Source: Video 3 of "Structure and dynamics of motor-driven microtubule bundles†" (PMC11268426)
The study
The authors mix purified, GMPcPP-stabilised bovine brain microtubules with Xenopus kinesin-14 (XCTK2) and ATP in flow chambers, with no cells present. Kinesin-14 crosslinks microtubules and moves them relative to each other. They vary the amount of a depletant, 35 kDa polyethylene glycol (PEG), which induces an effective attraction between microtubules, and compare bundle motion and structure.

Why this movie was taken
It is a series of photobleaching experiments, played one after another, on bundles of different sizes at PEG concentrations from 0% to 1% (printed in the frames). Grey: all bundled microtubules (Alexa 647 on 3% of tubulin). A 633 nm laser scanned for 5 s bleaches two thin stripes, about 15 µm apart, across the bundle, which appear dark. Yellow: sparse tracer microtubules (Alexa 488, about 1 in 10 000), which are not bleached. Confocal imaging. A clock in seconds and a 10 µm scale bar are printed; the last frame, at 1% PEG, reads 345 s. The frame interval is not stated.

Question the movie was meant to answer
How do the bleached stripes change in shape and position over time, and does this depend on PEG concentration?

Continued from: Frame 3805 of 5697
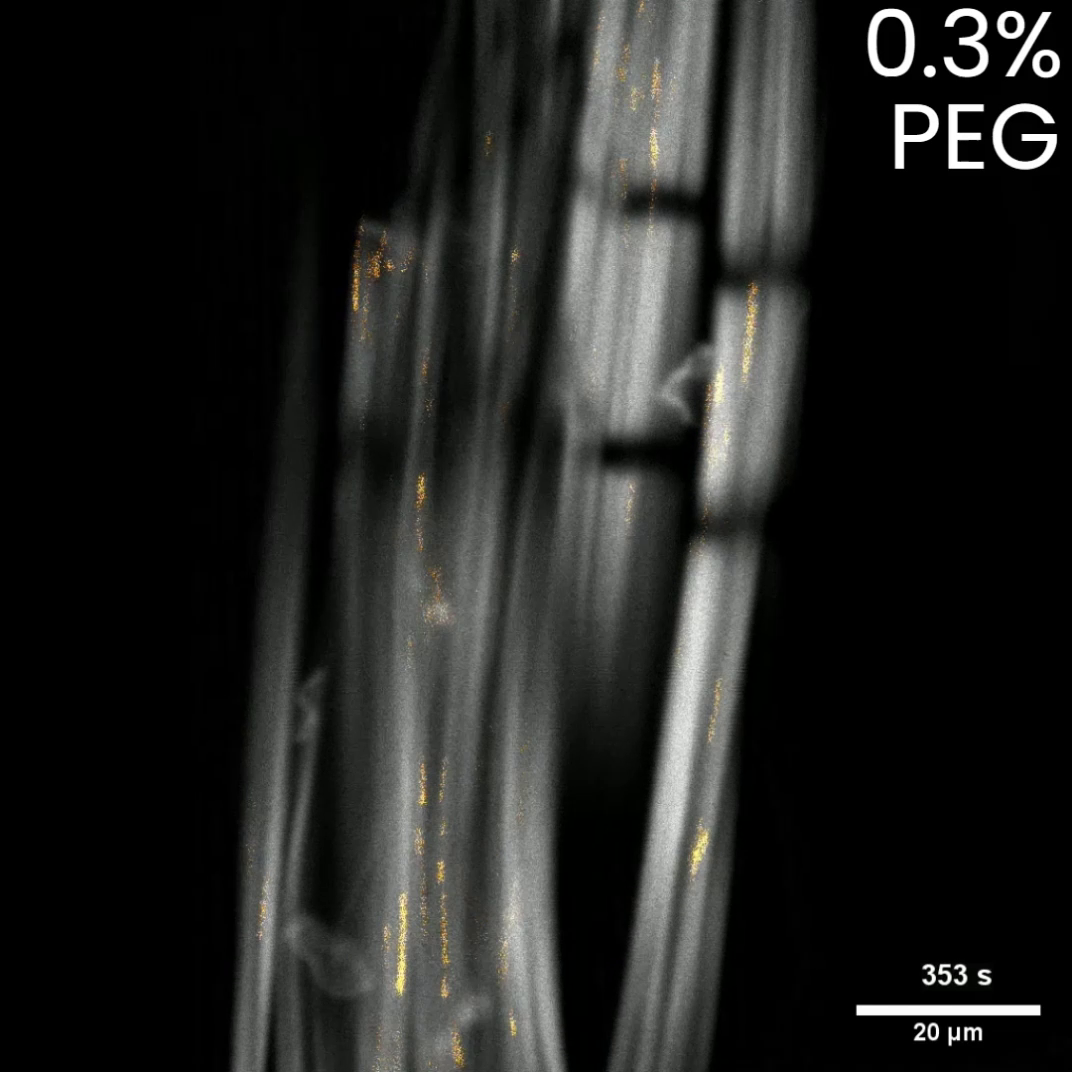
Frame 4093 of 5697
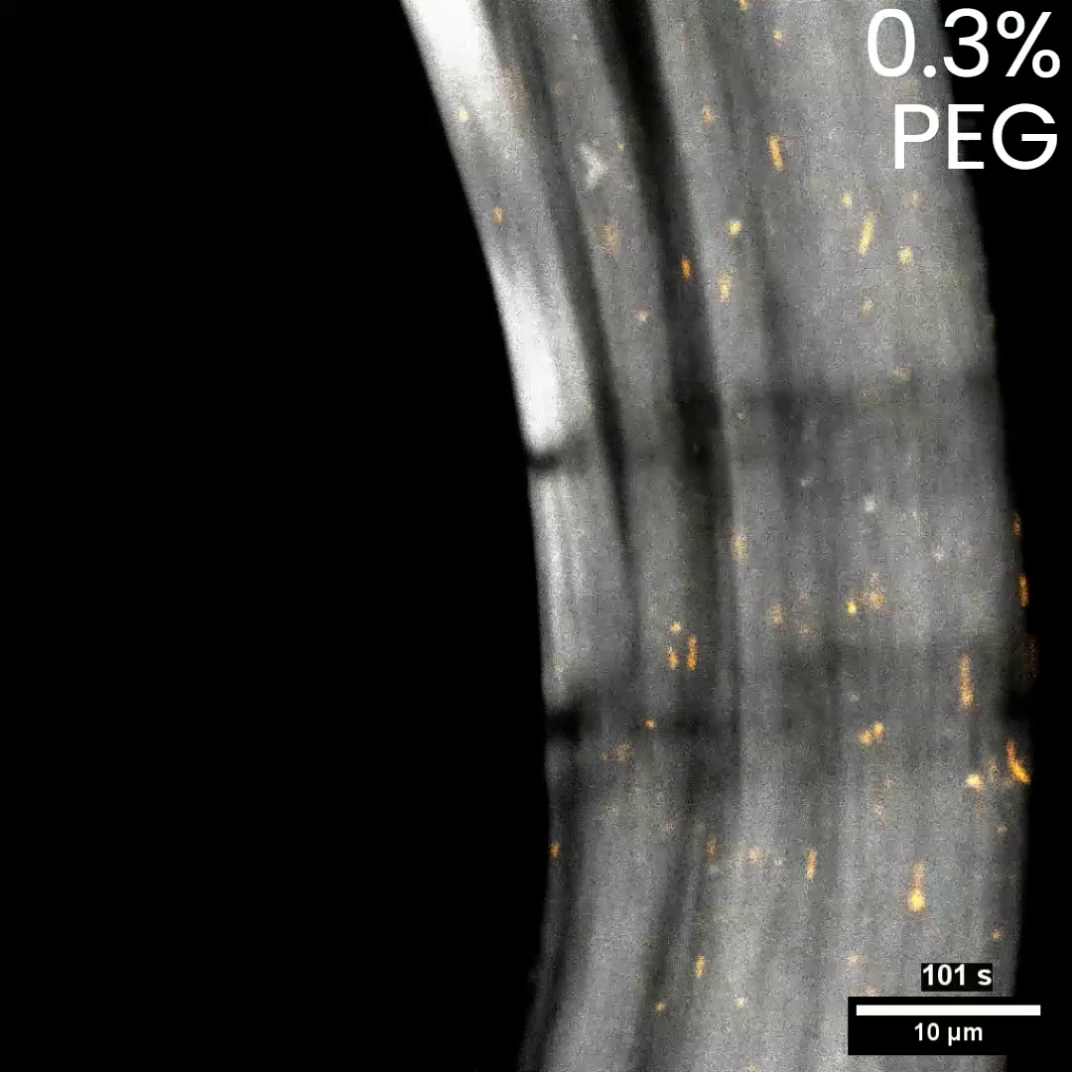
At 0.3% PEG, XCTK2 still slides opposed microtubules past each other through most of these two broad bundles, so this concentration gives a mixture of states rather than uniform arrest. The first bundle's sharp stripes at 17 s broaden by 78 s and are only faint by 136 s, even across a bright central strand, so brightness alone does not predict locking.

In the second bundle, sliding is graded across the width. The narrow bright strand along the inner curve keeps single dark stripes about 14 µm apart. Next to it the lower stripe has split by only about 2.7 µm at 101 s, but toward the outer edge by nearly 5 µm, or about 27 rising to 48 nm/s. The inner strand is probably condensed or of uniform polarity, and filaments crosslinked nearer to it may be slowed by it. The assembly also drifts lengthwise by 1–2 µm.

The preceding bundle's wider view at 414 s puts its stripes about 14 µm apart, so the earlier 27 µm came from a mismatched bar; its strand offset at 353 s was roughly 3.7 µm, accumulated at only about 12 nm/s.

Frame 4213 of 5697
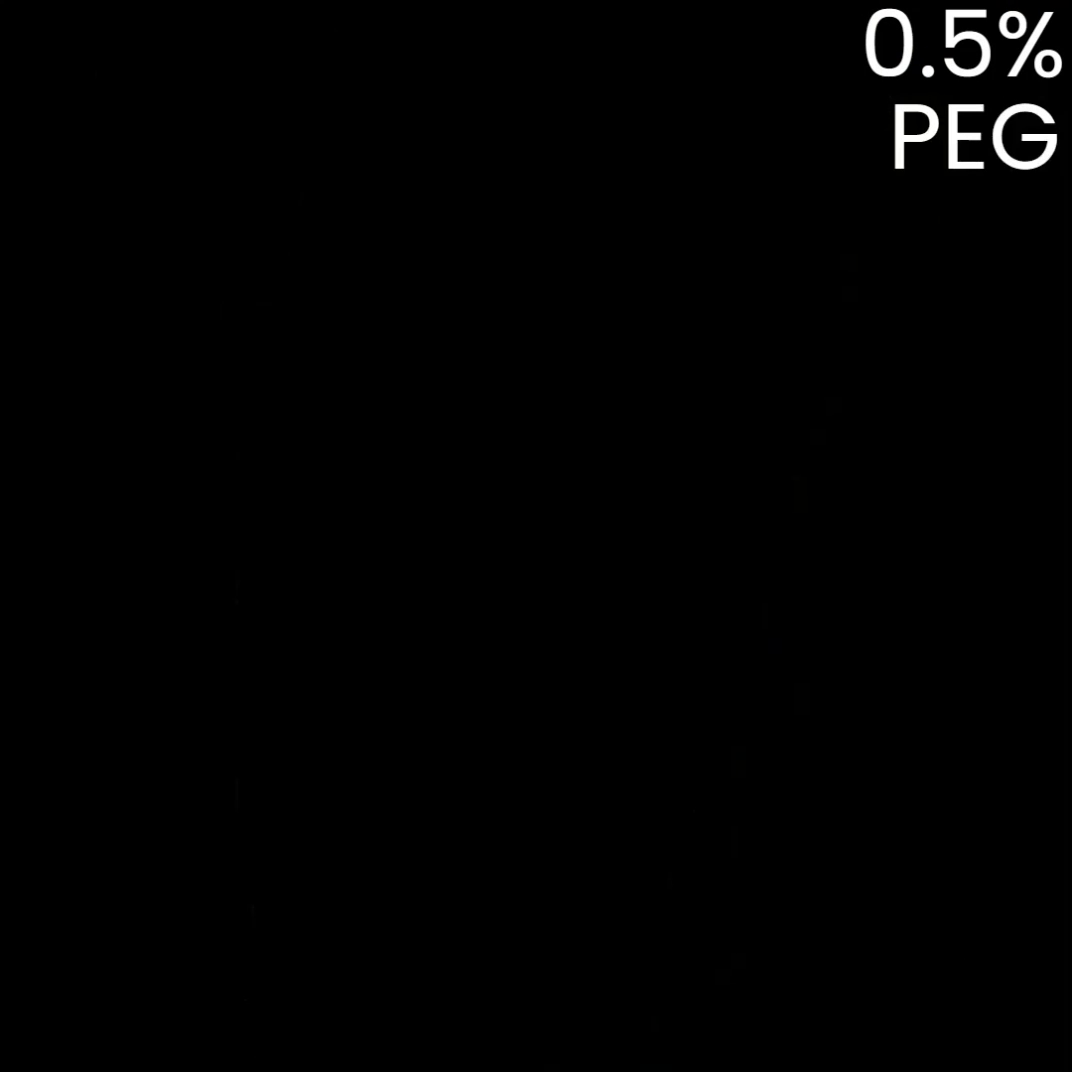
In the last 0.3% PEG bundle, XCTK2 keeps opposed microtubules sliding across essentially the whole width, and no strand holds the sharp stripes that marked locked regions elsewhere. The stripes are single and about 14 µm apart at 11 s, broaden by 37 s, and are faint and patchy by 84–110 s. Fast fading without clear pairs suggests a spread of filament speeds here.

The motion is lopsided: a tracer at the outer edge moves about 4 µm toward the curved end in 99 s, roughly 40 nm/s, while several interior tracers shift by 1 µm or less. One population is therefore nearly stationary, probably through drag or attachment. The tapered tip of a loose outer strand recedes in the same direction by nearly 10 µm, faster than this sliding, so peeling or loss of focus may contribute.

At 0.3%, sliding and locked strands thus coexist, varying from bundle to bundle. The 0.5% PEG label has appeared, with no bundle yet visible.

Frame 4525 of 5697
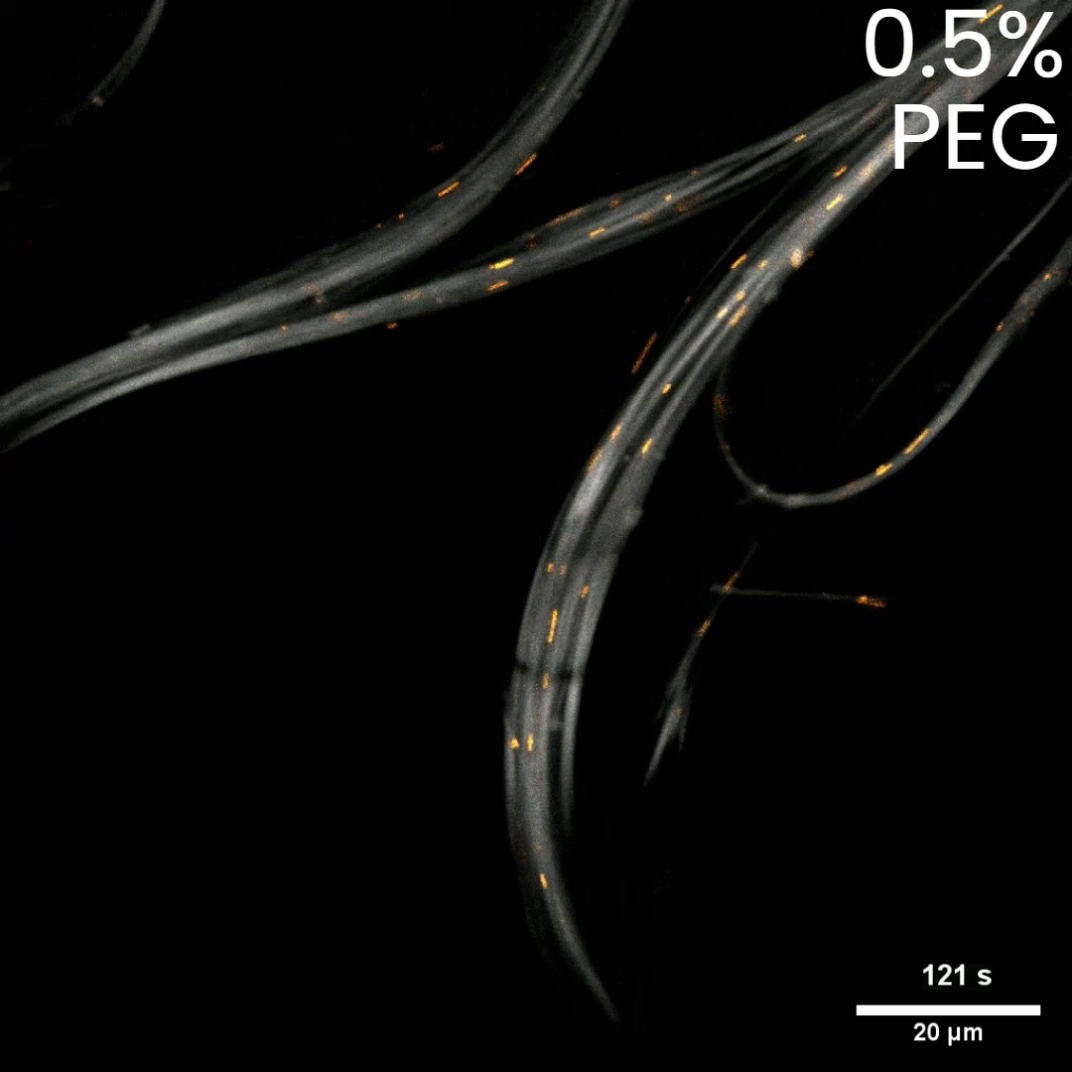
At 0.5% PEG, locked and sliding strands still share bundles, so XCTK2 has not been silenced. In the first, very broad bundle, the upper stripe is still a single thin line across the inner-side strands at 113 s, but it is weak through the outer ones, where opposed filaments probably still interpenetrate. In the second, the stripes are broad and faint by 58 s.

The third bundle moves about 8 µm toward its tapered tip in 119 s, stripes, edge aggregate and several tracers together. Stripe spacing stays near 14 µm, so this is mostly block translation, not extension. One interior tracer lags the lower stripe by about 2–2.5 µm, or 20 nm/s, showing slow residual sliding inside the block. The lower stripe remains single and sharp in several strands, while the upper one blurs and vanishes from the brightest strand by 63 s. Locking therefore varies along a bundle as well as between strands, perhaps with local polarity or packing.

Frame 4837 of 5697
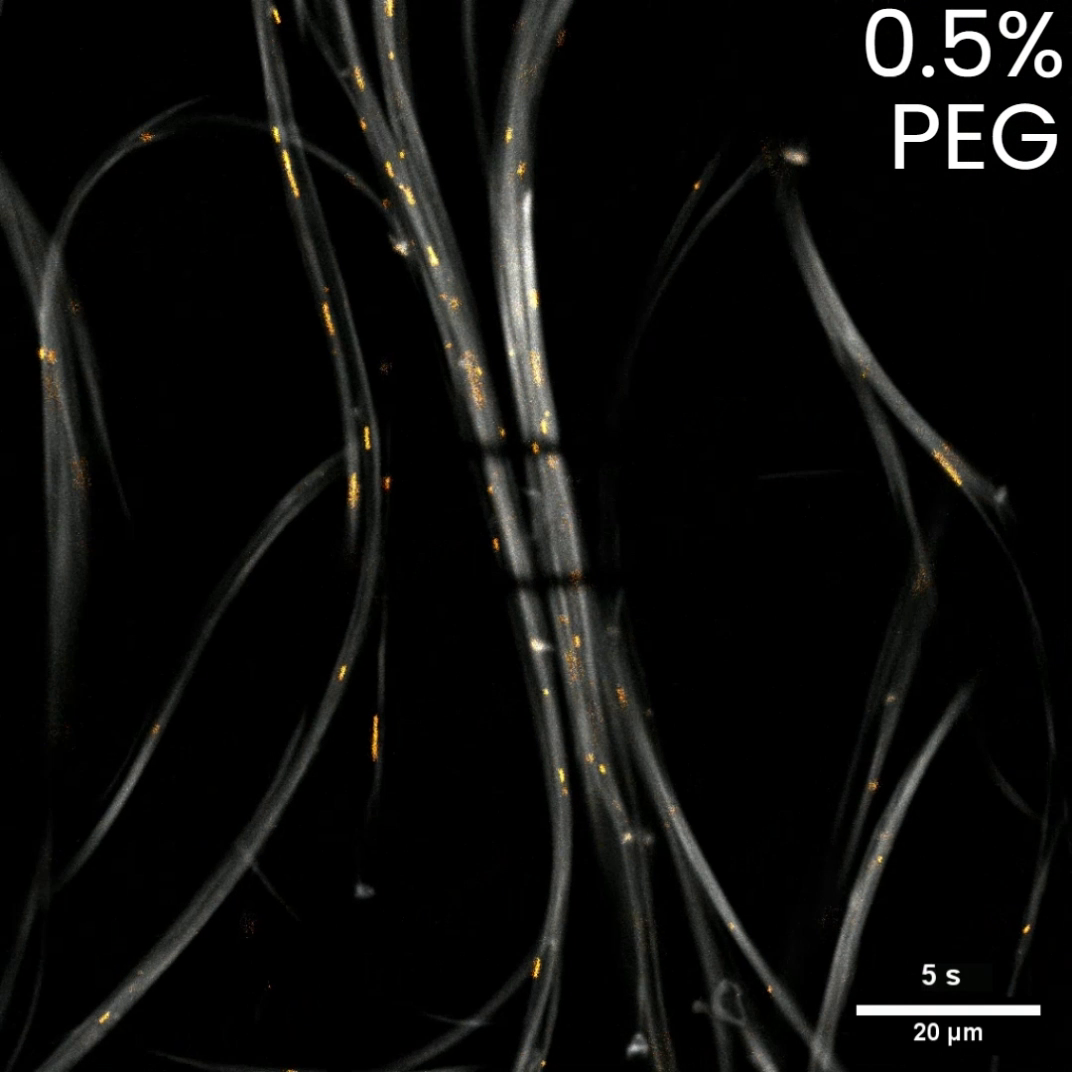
At 0.5% PEG, parts of the network stay locked while XCTK2 still produces slow internal slip. A narrow bundle has sharp single stripes at 14 s, and the upper one is still single at 98 s, and faintly visible beyond 120 s, with a tracer riding beside it throughout. The lower stripe fades sooner, and the stripes lose contrast in the dimmer edge strand, so some interpenetration probably continues there. Tracers move past each other only slowly: two neighbours in that strand separate from roughly 1.3 to 2.7 µm in 157 s, and both close on the tracer at the upper stripe by about 2 µm, or 10–15 nm/s, well below low-PEG sliding. Another, many-stranded assembly holds single stripes in several strands at 63–89 s but loses them in others, so strands in the same condition again behave differently.

The narrow bundle also bends into an arch as it is carried along. A bright ring beside it, a nearby aggregate and tracers in a neighbouring bundle all travel about 25 µm in the same direction between 14 and 197 s. At about 140 nm/s, shared by separate bundles, this is network-scale drift or flow rather than local antiparallel sliding.

Two adjacent bundles have just been bleached, with sharp single stripes about 15 µm apart at 5 s, too early to show sliding.

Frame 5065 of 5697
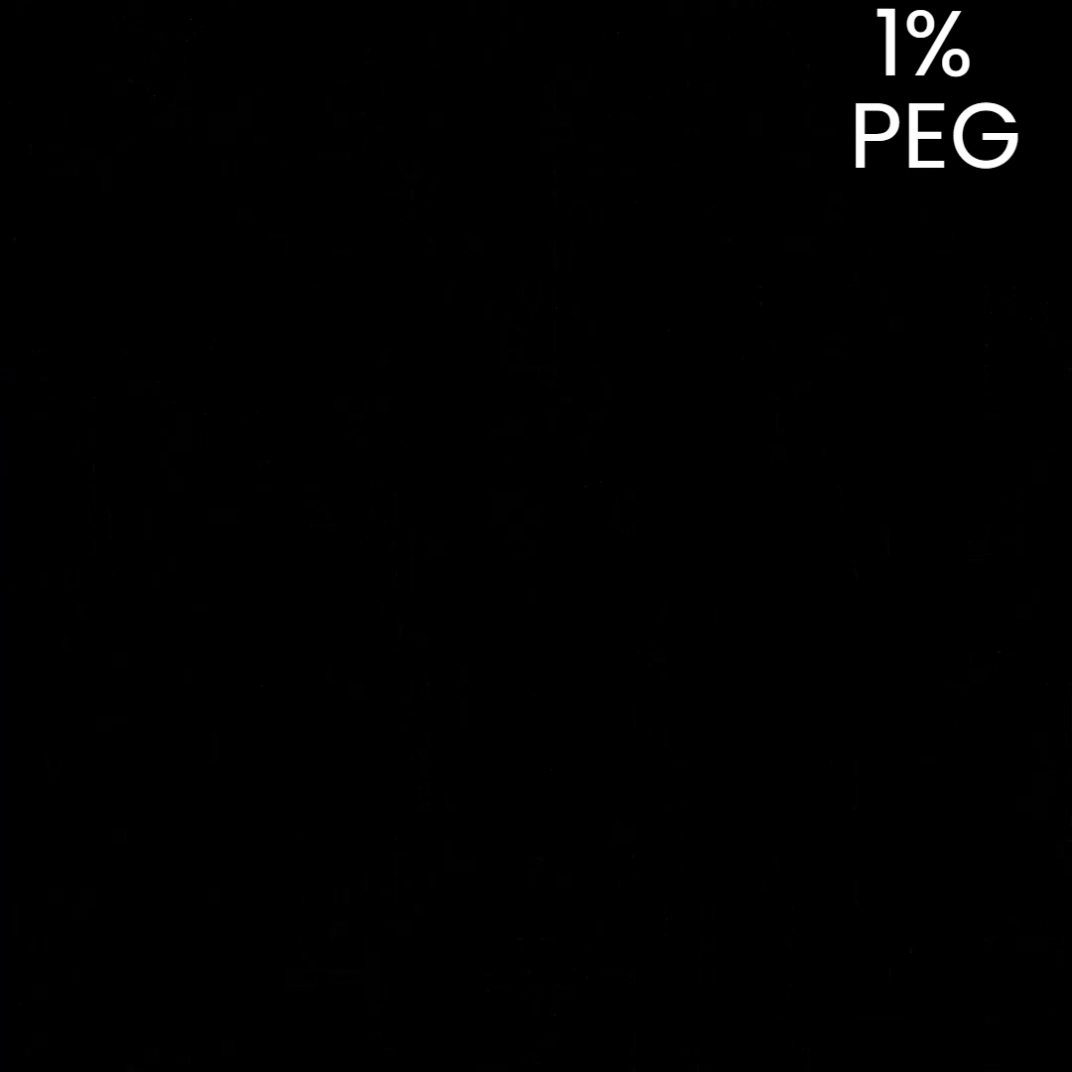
XCTK2 is probably still sliding microtubules through one another in these two 0.5% PEG bundles. Their sharp stripes are softened and broader by 40 s and barely detectable by 89 s, although the strands remain in focus. No clear line pairs emerge, which suggests a spread of filament speeds. Tracers support this: two along the edge of the dimmer bundle, about 6 µm apart at first, separate at roughly 30 nm/s, not far below earlier sliding rates. In the brighter bundle, tracers near the stripes travel toward its thicker end at about 60–75 nm/s, while those deeper in the bundle and an aggregate further down advance at only about 45–50 nm/s. The shared component is drift; the graded remainder could be sliding, or stretching along the bundle.

The two bundles also draw together until the gap closes, perhaps zippered by depletion and motor crosslinks, or pushed together by network motion. A long neighbouring bundle fades in pieces, more likely leaving focus than breaking. The 1% PEG label has appeared, with no bundle yet visible.

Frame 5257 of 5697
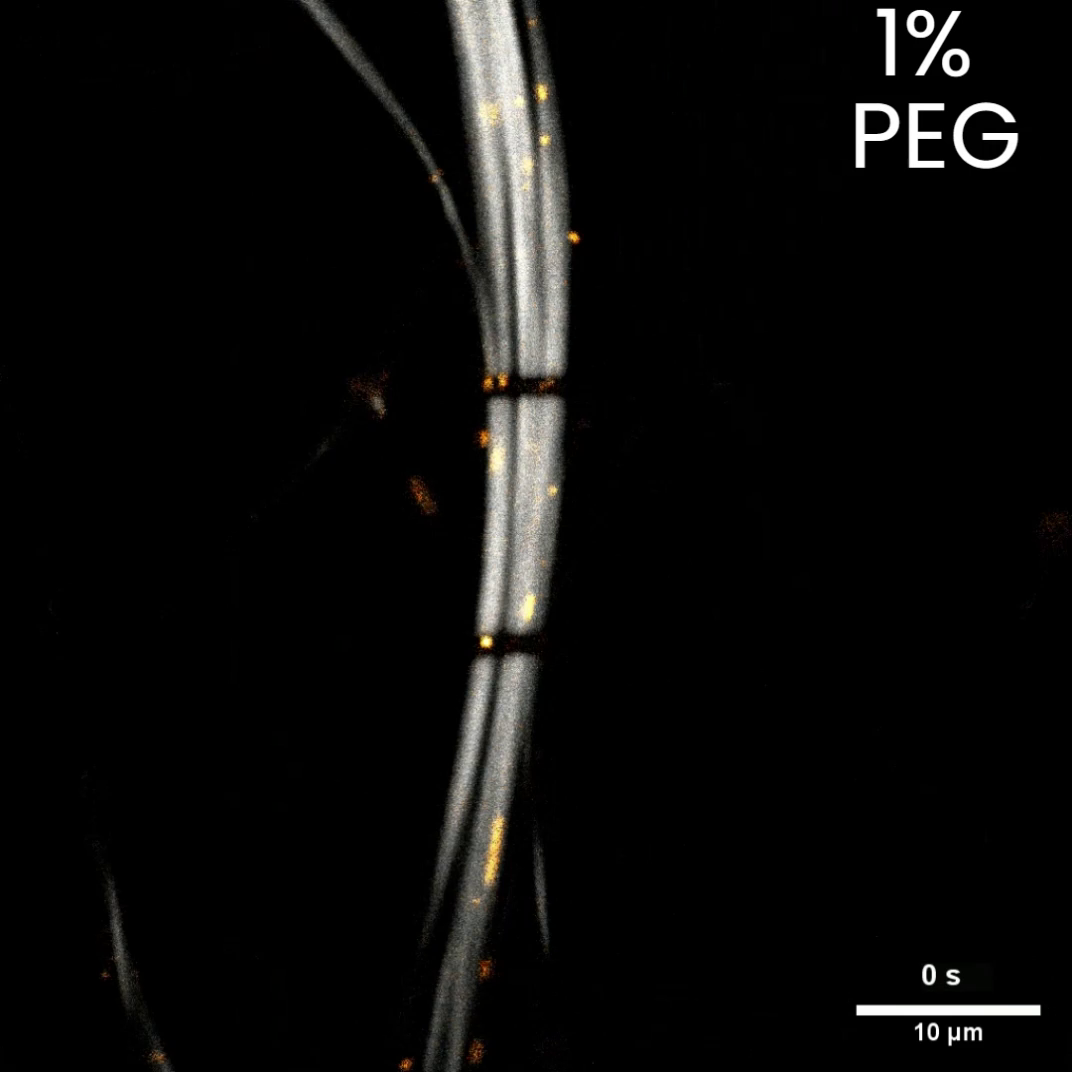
At 1% PEG, XCTK2 no longer drives obvious interpenetration throughout the bundle; most motion is now between groups of strands. In this broad bundle, stripes that are nearly continuous at 11 s break into a stagger of about 1.5 µm by 156 s. One group shifts toward the bundle's converging end and the other slightly the opposite way. Tracers agree: near the upper stripe, those in the first group advance about 1.7 µm, while two in the second retreat about 0.6 µm. The relative speed is only 10–15 nm/s, close to the strand-boundary rate at 0.3% PEG.

The advancing group also stretches: its tracers nearer the converging end advance about 2.5–3 µm in the same time. Opposed sliding could be lengthening the group, though tension from the joined end is also possible. Within the retreating group the stripes stay single and dark, so its filaments move as a block, probably because depletion packs them tightly or because they share polarity. Opposite net polarities in the two groups would explain motors sliding them apart. Stripes in the advancing group fade, so some internal mixing probably remains.

A narrower, tightly packed bundle has just been bleached, with sharp, single stripes 14 µm apart.

